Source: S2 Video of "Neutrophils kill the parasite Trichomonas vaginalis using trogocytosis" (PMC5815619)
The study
The authors mix neutrophils (PMNs) isolated from human donors' blood with the parasite Trichomonas vaginalis, a motile flagellated single cell, and test whether and how the neutrophils act against it.

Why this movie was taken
It is one of two 2D live-imaging examples of untreated cocultures. Neutrophils are unlabelled and seen in bright field (grey), settled on a glass-bottom dish in medium with 10% human serum. Parasite surface proteins are biotinylated and stained with streptavidin-Alexa 488 (green). Propidium iodide in the medium (red) stains nucleic acid of cells whose membrane is breached, of either type; dead neutrophils show multilobed nuclei. About one parasite was added per ten neutrophils. Parasites are about 10-15 µm across, neutrophils about 9 µm in suspension. Spinning-disc confocal, 37 °C, single panel; position and focus were moved by hand to follow parasites. The printed clock runs from 2 min 41 s to 10 min 58 s over 471 frames, roughly 1 s apart. Scale bar 10 µm.

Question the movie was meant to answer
How do neutrophils and a parasite interact over time, where is the green surface label found, and does any cell become red, and when?

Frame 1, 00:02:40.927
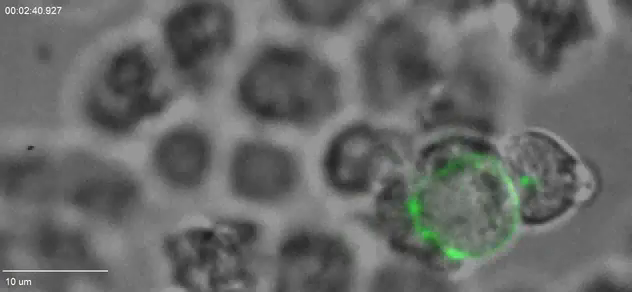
Human neutrophils are meeting a live *Trichomonas vaginalis*, a flagellated parasite as big as or bigger than they are, so engulfing it whole would be hard for any single cell. Neutrophils normally find targets by chemotaxis, grip them through receptors for antibody and complement (the 10% serum could supply both as opsonins), and then engulf them, release granule contents and oxidants, or cast out DNA traps. The biotin-streptavidin label marks the parasite's surface proteins, so label turning up in a neutrophil would suggest transfer of parasite surface material, while propidium iodide will report when either cell's membrane is breached.

Contact is already established. The parasite is rounded, about 10 µm across, and its label forms a nearly continuous rim with brighter patches along one side, where surface protein may be clustered or the membrane folded. Several neutrophils press against it, while others nearby remain rounded or ruffled and unattached. One attached neutrophil has a small spot of label just inside its edge facing the parasite. This may be a piece of parasite surface already taken, but a single plane cannot exclude a fragment lying on or under that cell. No cell shows propidium iodide, so the parasite's membrane still appears intact.

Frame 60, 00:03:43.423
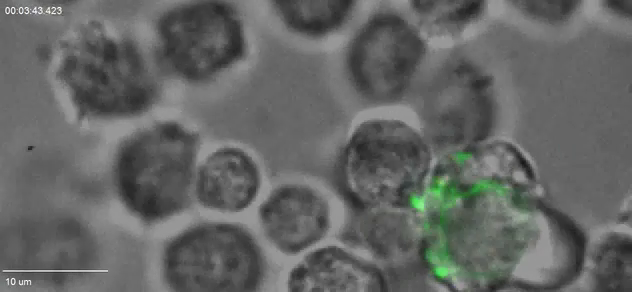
The neutrophils are tightening their hold, and one probably already carries a piece of parasite surface. At 2:42-2:43 the spot of label in the right-hand attached neutrophil is bright, about 2-3 µm long and lies well inside that cell's outline, with unlabelled space between it and the parasite's rim. It drops out of view by 2:44 as the focus moves, so its fate cannot be followed. The separation favours trogocytosis, biting off membrane pieces, which neutrophils also do to antibody-coated tumour cells, over a spot on the contact itself.

Label clumps where several neutrophils press on the opposite side, but the thin rim is not lost: it is nearly continuous again at 3:04-3:07, and the large clumps of 3:15-3:35 give way to strands as the plane changes. Clustering at contacts is therefore likely, while breakup of the whole rim is mostly focus.

From about 2:57, label also sits at the far edge of another attached neutrophil, several micrometres from the rim, and remains there now. A parasite fold, or capping by the parasite of its own cross-linked proteins, could look alike.

Another neutrophil elongates and crawls in beside the cluster. The parasite stays about 10 µm across and propidium iodide-negative, so any bites have not yet breached it.

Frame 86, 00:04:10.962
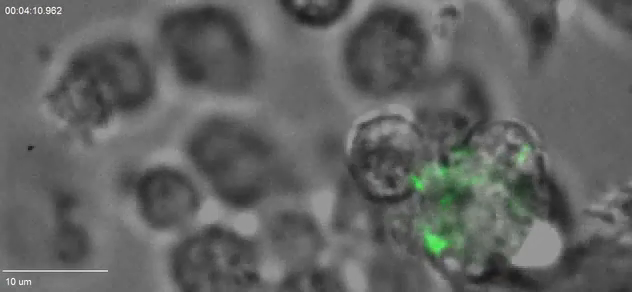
The neutrophils keep working on the parasite's surface, and at least one more is crawling toward it. The label arc facing the upper attached neutrophil breaks into separate patches, while bright clumps persist at the left contact and lower flank. By the end, a small patch also lies in the outer part of the upper neutrophil, away from the main rim. That would fit bitten-off membrane, though the plane has shifted, so a parasite fold above or below this neutrophil remains possible.

A free neutrophil slides past a smaller rounded one, apparently beneath it, and advances about 7 µm toward the cluster in 27 s. Roughly 15 µm/min is typical crawling speed, probably driven by actin at its front. Chemotaxis toward the parasite or signals from engaged neutrophils could guide it, but another neutrophil pushes a ruffled front away, so recruitment is not uniform.

Propidium iodide marks only fleeting specks outside cells; the parasite has no detectable breach yet.

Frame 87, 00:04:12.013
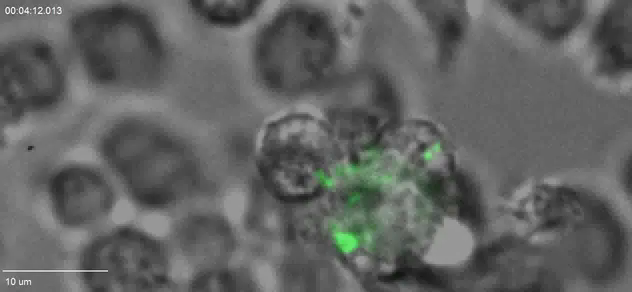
Neutrophils and parasite hold the same arrangement over this one second. The field was recentred by hand, so the shared shift of every cell is not migration. Label remains at the left contact and in the large clump on the parasite's lower flank, so these are stable accumulations on this timescale.

The patch in the outer part of the upper neutrophil also persists, now resolving into two adjoining spots beside a small pale area. That could be bitten-off parasite membrane in or near a compartment, but a slight focus change could split one patch into two, and a parasite fold above or below is still not excluded.

Recentring brings more of a neutrophil on the far side into view, with a granular, ruffled front facing the cluster. It may be polarizing toward the parasite, though one second cannot show whether it is advancing. No cell shows propidium iodide, so there is still no detectable breach.

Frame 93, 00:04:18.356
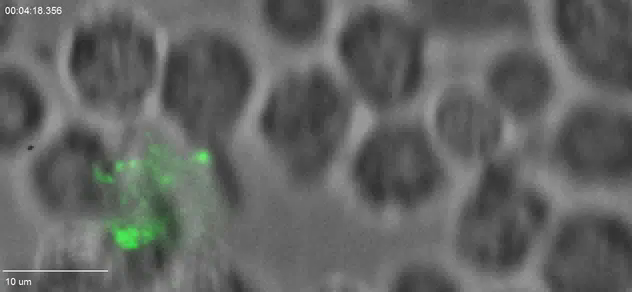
Neutrophils keep their grip on the parasite, and the label they hold stays where it was. Across about five seconds of stage shifts, the lower-flank clump, the contact with the left neutrophil and the spots in the outer part of the upper neutrophil keep their places relative to one another. Those spots therefore travel with the cluster, which argues against loose debris on the dish but not against an overlapping parasite fold.

By about 4:16 the two adjoining spots read mostly as one compact spot. The split I described earlier was therefore probably tilt or focus, not a compartment dividing, though bitten-off membrane rounding up could look similar.

The neighbouring neutrophil reshapes its ruffled front without closing the gap, so polarization has not yet become approach.

At 4:18 the neutrophils seem abruptly rearranged, but bright field and label were evidently recorded at different stage or focus positions, so label cannot be assigned to cells here. No cell shows propidium iodide.

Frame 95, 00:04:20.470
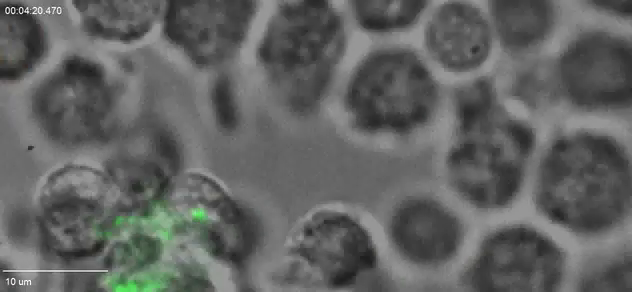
The neutrophils and parasite are still locked together: once label and bright field line up again at 4:20, the cluster has much the same arrangement as before the stage move. The label's pattern (left contact, central band, lower clump and isolated bright spot) has simply shifted as a unit. Its absence at 4:19 reflects stage and focus movement, not lost or digested surface protein.

The bright spot again overlaps the body of an attached neutrophil, set apart from the main labelled band. Its persistence supports stable association with that cell, consistent with a bitten-off piece of parasite membrane, though one plane cannot prove it is inside.

Propidium iodide briefly marks a cell-sized object at the edge of view at 4:19, the first such signal noted. It lies outside the cluster and was probably already dead when the stage exposed it; its identity is unclear because the channels may be misaligned. The engaged parasite and its neutrophils show no detectable breach.

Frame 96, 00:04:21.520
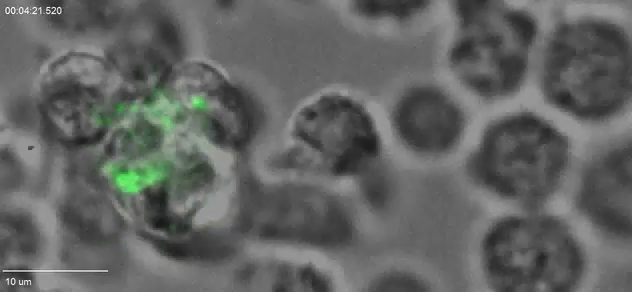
The neutrophils and parasite stay bound in the same arrangement. The whole field moved about 10 µm with the stage, and the label pattern moved with it: left contact, central band, lower clump and the isolated spot over the right-hand attached neutrophil. That spot has therefore survived another shift, which again fits a retained piece of parasite membrane without proving it is inside the cell.

The recentring exposes the cluster's far side. The large label clump, which I placed on the lower flank, actually has more cell material beyond it: a curved edge, a dark body and a smooth pale area. This is probably another neutrophil pressed against or spread over the parasite, putting the clump at a contact, but part of the parasite itself could look the same.

The nearby free neutrophil has a pale, granular protrusion on the side facing the cluster, still short of contact. Propidium iodide marks no cell, so no breach is detectable.

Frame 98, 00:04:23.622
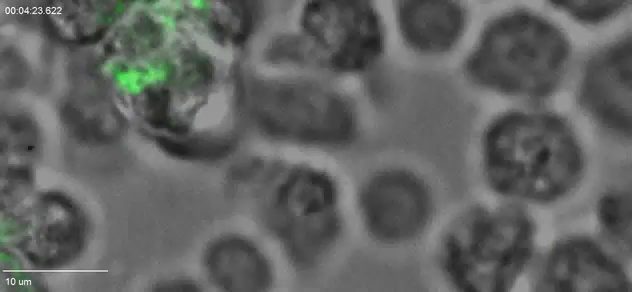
The neutrophils and the first parasite hold their arrangement for these two seconds. The lower clump of surface label, the central band and the spot over the right-hand attached neutrophil keep their relative places while the stage shifts everything about 10 µm, so nothing shows further transfer or loss.

The new view suggests neutrophils are engaging at more than one site. At the field's edge, a rounded neutrophil sits against faint, curved label about 20 µm from the first cluster. This is probably a second parasite, its label outlining part of the surface, though a detached piece of labelled membrane could look similar when cut off by the edge. It came in with the stage move, so when contact began is unknown.

Between the two sites, one free neutrophil still points its pale protrusion at the first cluster, and another, now fully in view, has a granular extension on its cluster-facing side. Whether these are leading fronts or trailing tails needs a longer look. Propidium iodide marks no cell here.

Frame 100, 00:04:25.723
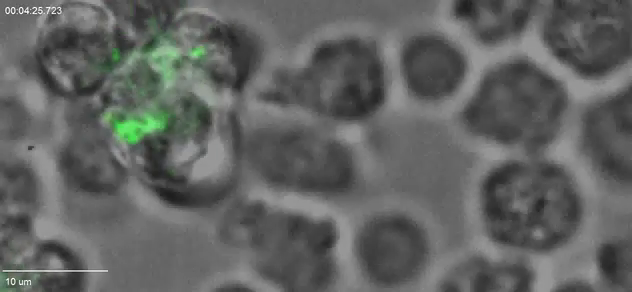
The engaged neutrophils keep the parasite gripped while the far side of the cluster reshapes. There, a small pale pocket becomes larger and clearer within two seconds, and a thin dark strand now separates it from the larger pale area, itself changing shape. Probably a neutrophil or parasite fold is moving across a fluid-filled gap or vacuole, driven by actin, though slight refocusing could sharpen the same border. A faint fleck of label in the dark body beside it was there two seconds ago, so it does not mark a new bite.

The main clump, the contact with the left neutrophil and the isolated spot on the right-hand one keep their places through another 5 µm stage shift.

The two free neutrophils also remodel: the upper one's blunt lobe tapers to a narrow tip pointing at the cluster, and the lower one's surface becomes more ruffled. Neither clearly advances, so front and tail remain undecided. The probable second parasite has mostly left view. No cell shows propidium iodide.

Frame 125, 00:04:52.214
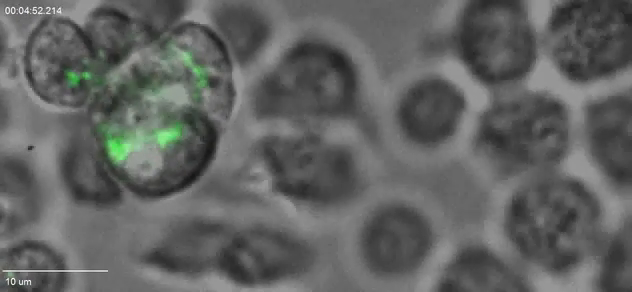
Neutrophils appear to be spread closely around the parasite, with its labelled surface protein concentrated at the interfaces. At 4:52 the far-side cell has a distinct rounded outline, supporting a neutrophil, and the large clump forms a band along its parasite-facing side. The right-hand neutrophil is a crescent, with label along its inner border. What I called an isolated spot in that cell may therefore belong to this interface, weakening it as evidence of a bite.

The left neutrophil offers better evidence for trogocytosis: label now lies roughly 2 µm inside its outline, though overlap above or below remains possible. The dimmer label around 4:44-4:48 coincides with refocusing, not detectable loss.

The lower free neutrophil stretches into a spindle, its tip advancing about 7 µm past the cluster without contact. The upper one retracts its narrow tip and broadens away from the cluster, so that tip was not a sustained approach. No cell shows propidium iodide.

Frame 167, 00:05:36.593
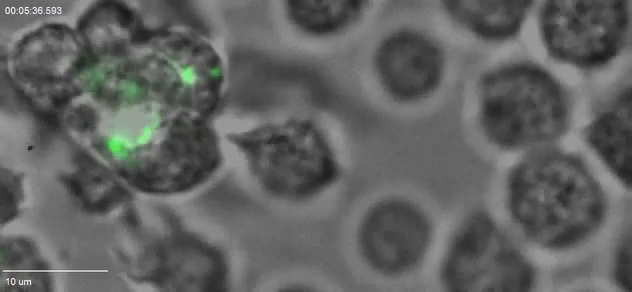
The neutrophils continue to hold and probably nibble the parasite, whose membrane still excludes propidium iodide. In the right-hand neutrophil, the label along its inner border becomes discrete spots by 4:59-5:14, some lying across the cell toward its outer edge. One bright spot and a dimmer one at that edge remain at 5:36. This restores support for trogocytosis that I had downgraded, although parasite folds could still overlap.

The left neutrophil's label compacts into a spot by 5:06-5:14, as ingested membrane might, then is absent after refocusing, so loss or digestion cannot be inferred. At 5:21 the cluster keeps its outlines while the free neutrophils blur, indicating that it stands taller than they do. In these higher planes the pale region cupped by the lower attached neutrophil is a rounded body about 8-10 µm across with a faint labelled rim, so it is probably the parasite's own body rather than a fluid-filled gap.

Recruitment continues. The upper free neutrophil extends a granular front to the cluster's edge by about 5:06. The spindle-shaped one moves below the cluster, rounds up and by 5:10 sends a thin process to its base, its body still a few micrometres away. A third free neutrophil, lying between these two, bears thin, retraction-fibre-like processes and at 5:36 points a tapered one at the cluster without clear contact.

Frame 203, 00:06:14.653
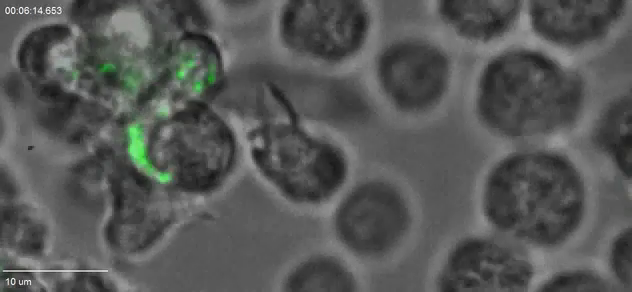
The neutrophils now seem to be pulling labelled surface away from the parasite. From about 5:55 the pale region marking the parasite's body shifts some 9 µm away from the lower neutrophil that cupped it, over roughly 20 s, while neighbouring cells barely move. The bright label stays behind, drawn from a broad clump into a curved strand about 6 µm long against that neutrophil. Probably the parasite's body slid away, by its own motility or pushed by its attackers, while adhesion held its membrane, perhaps a step before trogocytosis; refocusing onto an edge-on contact could look similar, though it would not by itself move the body.

The right-hand neutrophil shows several small spots across it by 5:50-6:02, a single one at 6:10 when the plane is slightly different, and several again at 6:14. It therefore probably holds spots at more than one depth, as several bites would leave, and the changing number need not be fragmentation.

The neutrophil below closes on the cluster, its body reaching it by about 5:55-6:02, then spreads a thin lamella beneath, so recruitment continues. The nearby right-hand free cell ruffles and ends with a slender process, without clear attachment. Propidium iodide marks no cell, so the parasite shows no detectable breach.

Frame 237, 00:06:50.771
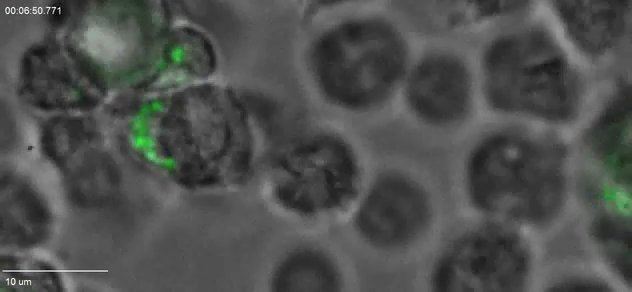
The lower neutrophil probably now holds the strand of parasite surface inside its own boundary. At 6:14 the label lay along its outer side; from 6:39 it is a broader, beaded crescent within a dark margin that appears continuous with this cell's outline, with no obvious parasite body directly against it. This supports engulfment of detached membrane, although a thin parasite lobe or second neutrophil wrapped around it remains possible. The sparse spots at 6:21 came from a different focal plane, so they do not show breakup and reassembly.

Both upper neutrophils also carry label: a compact spot within the left cell at 6:32, and in the right one label around a small vacuole-like space, then one bright spot. Multiple neutrophils taking bites fits best, while the parasite's body remains rounded.

The nearby free neutrophil withdraws its slender process, rounds up, then ruffles again without attaching. Label appears at the far edge by 6:39, possibly a second parasite. Propidium iodide reveals no breached cell.

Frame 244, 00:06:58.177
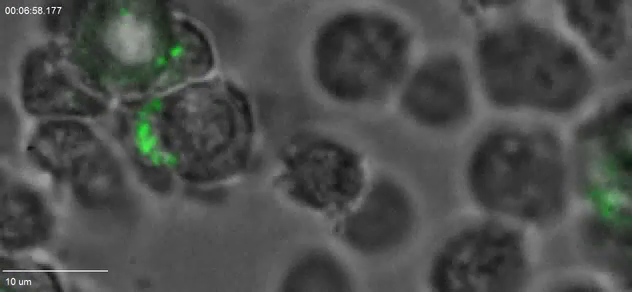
The lower neutrophil keeps its strand of parasite surface and seems to be closing more of its own margin around it. The crescent holds its position but becomes thicker and more beaded over about seven seconds, while dark lobes emerge just outside it and beneath the cell. Engulfed membrane gathering inside would look like this, but the lobes could belong to another neutrophil underneath, and refocusing may have sharpened the beads.

The parasite's rounded body shifts about 2-3 µm toward the right-hand neutrophil, leaving a wider pale border beside the left one. The crescent does not follow, which strengthens the case that it has separated from the body. The right neutrophil keeps its bright spot, with a second nearer the parasite's rim, perhaps at the contact. The left cell's faint label dims, possibly just leaving focus.

The nearby free neutrophil contracts, turns rough with short fine processes, and edges away from the cluster against a neighbour. Propidium iodide marks no cell, so the parasite shows no detectable breach.

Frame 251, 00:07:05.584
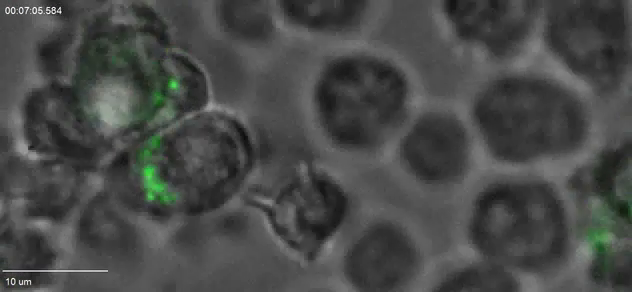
The neutrophils press the parasite closer while the lower one keeps the detached surface strand. Relative to the right-hand neutrophil's bright spot, the parasite's pale zone slides about 3 µm toward the junction of the left and lower neutrophils, and the pale gap beside the left cell closes. Parasite motility or neutrophil squeezing could drive this. Recentring now shows faintly labelled parasite extending well beyond the pale zone, so the shift I called movement of its whole body may have been movement of only part of it.

The crescent does not follow. It stays inside a smoother, oval outline, favouring engulfment over a parasite lobe, though overlap remains possible. Its brief overlap with the upper cells at 7:00 is a stage-move mismatch, not new transfer.

The nearby free neutrophil reverses its retreat: it smooths by 7:01, pulls off its neighbour leaving a tapered tail, and at 7:04-7:05 extends a slender process almost to the lower neutrophil. Firm contact is not evident. Propidium iodide marks no cell.

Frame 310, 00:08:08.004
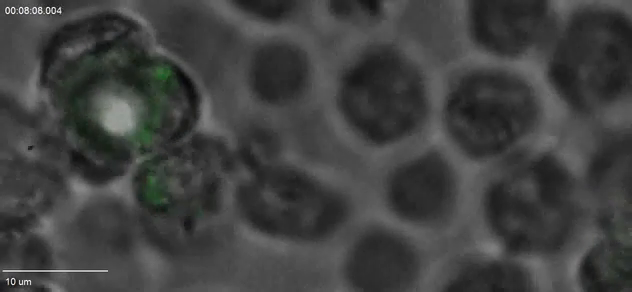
The neutrophils still encircle a largely intact parasite, and its surface label is concentrated low down, where they grip it. In higher planes (7:16, 7:57, 8:08) the parasite is a rounded body about 10 µm across with a faint, nearly continuous rim, while lower planes (7:26-7:37) show bright spots and the crescent. The dimming by 8:08 is therefore mostly focus, not lost label. The pale zone sits at the centre of that rim, so it is probably light refracted by the tall parasite and a fair marker of where its body lies.

In the lowest planes, at about 7:28-7:33, bright spots up to 1-2 µm across lie within the left neutrophil's outline, and others lie across the right one, which favours bites by several cells. At 7:25 and again at 7:35-7:38 a beaded line of label runs from the parasite's side to the crescent in the lower neutrophil. That fits a membrane tether being drawn out during trogocytosis and means the crescent may not have been fully detached, though overlap could mimic a bridge.

An upper neutrophil is spread as a cap over the parasite, clearest by 8:08. The free neutrophil's process appears to meet the lower neutrophil from about 7:08 to 7:26, then withdraws by 7:38; by 8:08 the cell is again beside it. It does not visibly reach the parasite. At the far edge, a rounded labelled body strengthens the case for a second parasite. No propidium iodide-filled nucleus appears.

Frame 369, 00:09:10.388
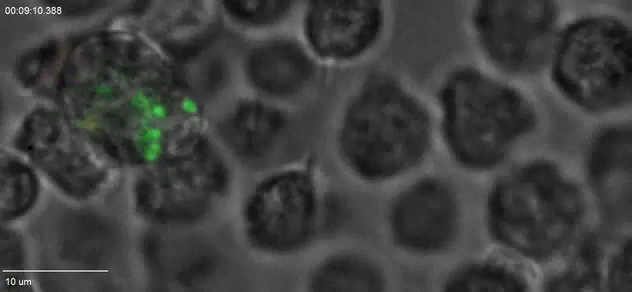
The parasite has probably just been killed. Propidium iodide appears faintly by 8:44 and by 8:45 fills a single round nucleus, about 4 µm across by 8:49, within the cluster and about 2 µm from where the parasite's refractive centre had been. One compact nucleus there fits *Trichomonas* better than a multilobed neutrophil, though a neutrophil that died in the cluster could look similar.

The rounded body, with its bright refractive centre, is still present and propidium iodide-negative at 8:25-8:29. When a similar plane returns at 8:42 that centre is gone and dim label is spread through the body, so collapse and breach probably fell between about 8:29 and 8:45. The exact onset is hidden because the plane lay near the dish from 8:33 to 8:40; there, bright label fills the lower neutrophil's edge and spots lie in the left neutrophil. Breach after minutes of label transfer fits cumulative trogocytic damage, but secreted toxins are not excluded.

The nuclear signal dims at 8:50-8:58, is bright again from 9:00 to 9:06 and leaves a thin streak at 9:10, following the focus, so DNA is not being lost. By 9:03 the nucleus has shifted about 3 µm to the cluster's edge, perhaps squeezed out of the collapsing parasite. Neutrophils stay packed around beaded label.

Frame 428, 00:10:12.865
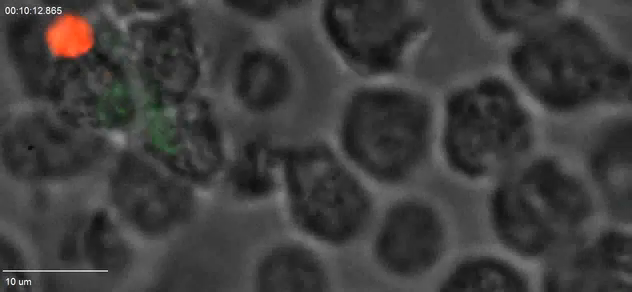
The parasite's death now looks lasting, with its remains apparently shared among living neutrophils. Propidium iodide again fills one compact, round nucleus about 4 µm across from 9:27. It dims toward 10:02 as the cluster blurs, then returns bright at 10:12, so the DNA stays in place. Its unlobed shape still favours *Trichomonas*. It lies at the cluster's margin, several micrometres from most label, as expected after it shifted outward just after the breach, but a neutrophil with a condensed, rounded nucleus remains possible.

Parasite surface protein is scattered: at 9:18-9:20 bright spots lie in or on the left and lower neutrophils. The lower cell's label was therefore out of plane at 9:10, not lost. From 9:27 to 9:48 one compact spot, about 1.5 µm across, lies at the tip of another neutrophil on the cluster's upper side, clear of the main mass. At 10:12 two dim labelled patches overlap separate neutrophils across a pale cleft, and no continuous parasite rim remains. This fits ingested fragments after trogocytosis, or engulfment of remnants after death; dimness alone cannot show digestion.

The nearby free neutrophil keeps ruffling and remains propidium iodide-negative, as do the other recognisable neutrophils.

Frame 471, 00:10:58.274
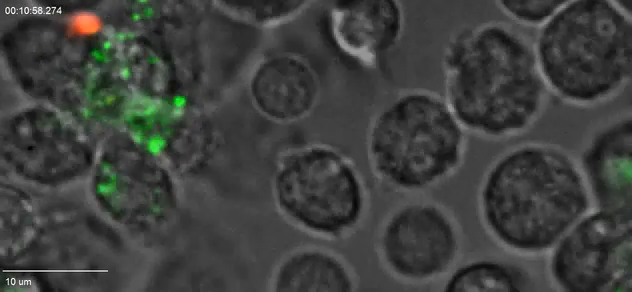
The neutrophils outlive the parasite, and its surface protein now lies among several of them. At 10:58 a cell at the base of the cluster carries a labelled patch about 2 µm across plus scattered spots within its outline, several micrometres from the main mass. Only small spots were seen there at 10:20. Puncta also overlap the upper cells. This fits trogocytosis or uptake of remnants, though focus sharpened between 10:50 and 10:58, so the patch may predate its appearance. The near loss of label at 10:35-10:43 is also focal, not digestion.

The dead nucleus stays at the cluster's margin and looks flattened in lower planes but round at 10:35, so its smaller profile does not show condensation. It is still unlobed, favouring the parasite. No other nucleus fills with propidium iodide.

The nearby free neutrophil throws a tapered process away from the cluster by 10:27, then retracts and rounds up unattached by 10:50. It never visibly joins the attack. At the far edge, diffuse label over another cell may belong to the second parasite.

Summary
Human neutrophils attack a parasite too large for one cell to engulf easily: they surround it, grip its surface and probably bite pieces away (trogocytosis). At 2:41 several already touch a parasite with a nearly continuous rim of labelled surface protein, and at 2:42-2:43 a bright piece of label lies inside the right-hand neutrophil, clear of the rim. Label then clumps at the contacts, and by 4:52 it lies within the left neutrophil's outline and along the interfaces with the right and lower ones. More neutrophils join, one reaching the cluster around 5:55-6:02. From about 5:55 the parasite's body slides some 9 µm from the lower neutrophil, leaving a strand of label that by 7:05 lies within that cell's outline; at 7:25 and 7:35-7:38 a beaded line still links it to the parasite's side. The rounded body persists until about 8:29. By 8:42 it has lost its refractive centre, and by 8:45 propidium iodide fills one compact nucleus, probably the parasite's, which then shifts to the cluster's edge. At 10:58 that nucleus persists and label is scattered over several propidium iodide-negative neutrophils.

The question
The movie answers most of it. Several neutrophils engage one parasite throughout. Label begins as a parasite rim (2:41), gathers at contacts, and appears within neutrophil outlines (2:42, 4:52, 7:05, 7:28, 10:58). Because label reaches neutrophils minutes before any detected breach, biting before death fits best, but single, shifting planes cannot exclude folds or overlap, and no bite is seen from start to finish. One nucleus in the cluster becomes propidium iodide-positive, probably between 8:29 and 8:45, and stays so. Its unlobed shape, and its first appearance about 2 µm from the parasite's former centre as that body collapses, favour the parasite; a companion recording of the same coculture ends with a similar single compact nucleus. Later dimming follows focus. A brief signal at the field's edge at 4:19 remains unidentified.

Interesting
1. Neutrophils differ in commitment. One free cell close to the cluster ruffles, polarizes and retracts for minutes; its process appears to touch the lower neutrophil at about 7:08-7:26, but it never visibly reaches the parasite. It may be unprimed, or unable to find exposed parasite surface. The behaviour is fairly clear, its cause unknown. Track many cells while imaging calcium, or replace unattached cells with fresh ones.

2. Label is drawn into a strand and a beaded link as the parasite's body moves away, before any detected breach (5:55-7:38). Neutrophils might tear off membrane by pulling tethers, with local damage accumulating. Confidence is moderate to low because of focus. Fast volumetric imaging with separate neutrophil and parasite membrane dyes, with and without actin or myosin inhibitors, would test this.

3. No web of extracellular DNA is visible with propidium iodide, even after the probable death, so killing here may not need DNA traps. These generally take 2-4 h to deploy [PMC7536067], far longer than this movie, though parasite strains that resist trogocytic killing are later killed in a DNase-sensitive way [PMC12345268]. Confidence is moderate, since thin strands or other planes could be missed. Test with DNase, a more sensitive extracellular DNA dye, and staining for neutrophil elastase and citrullinated histone.

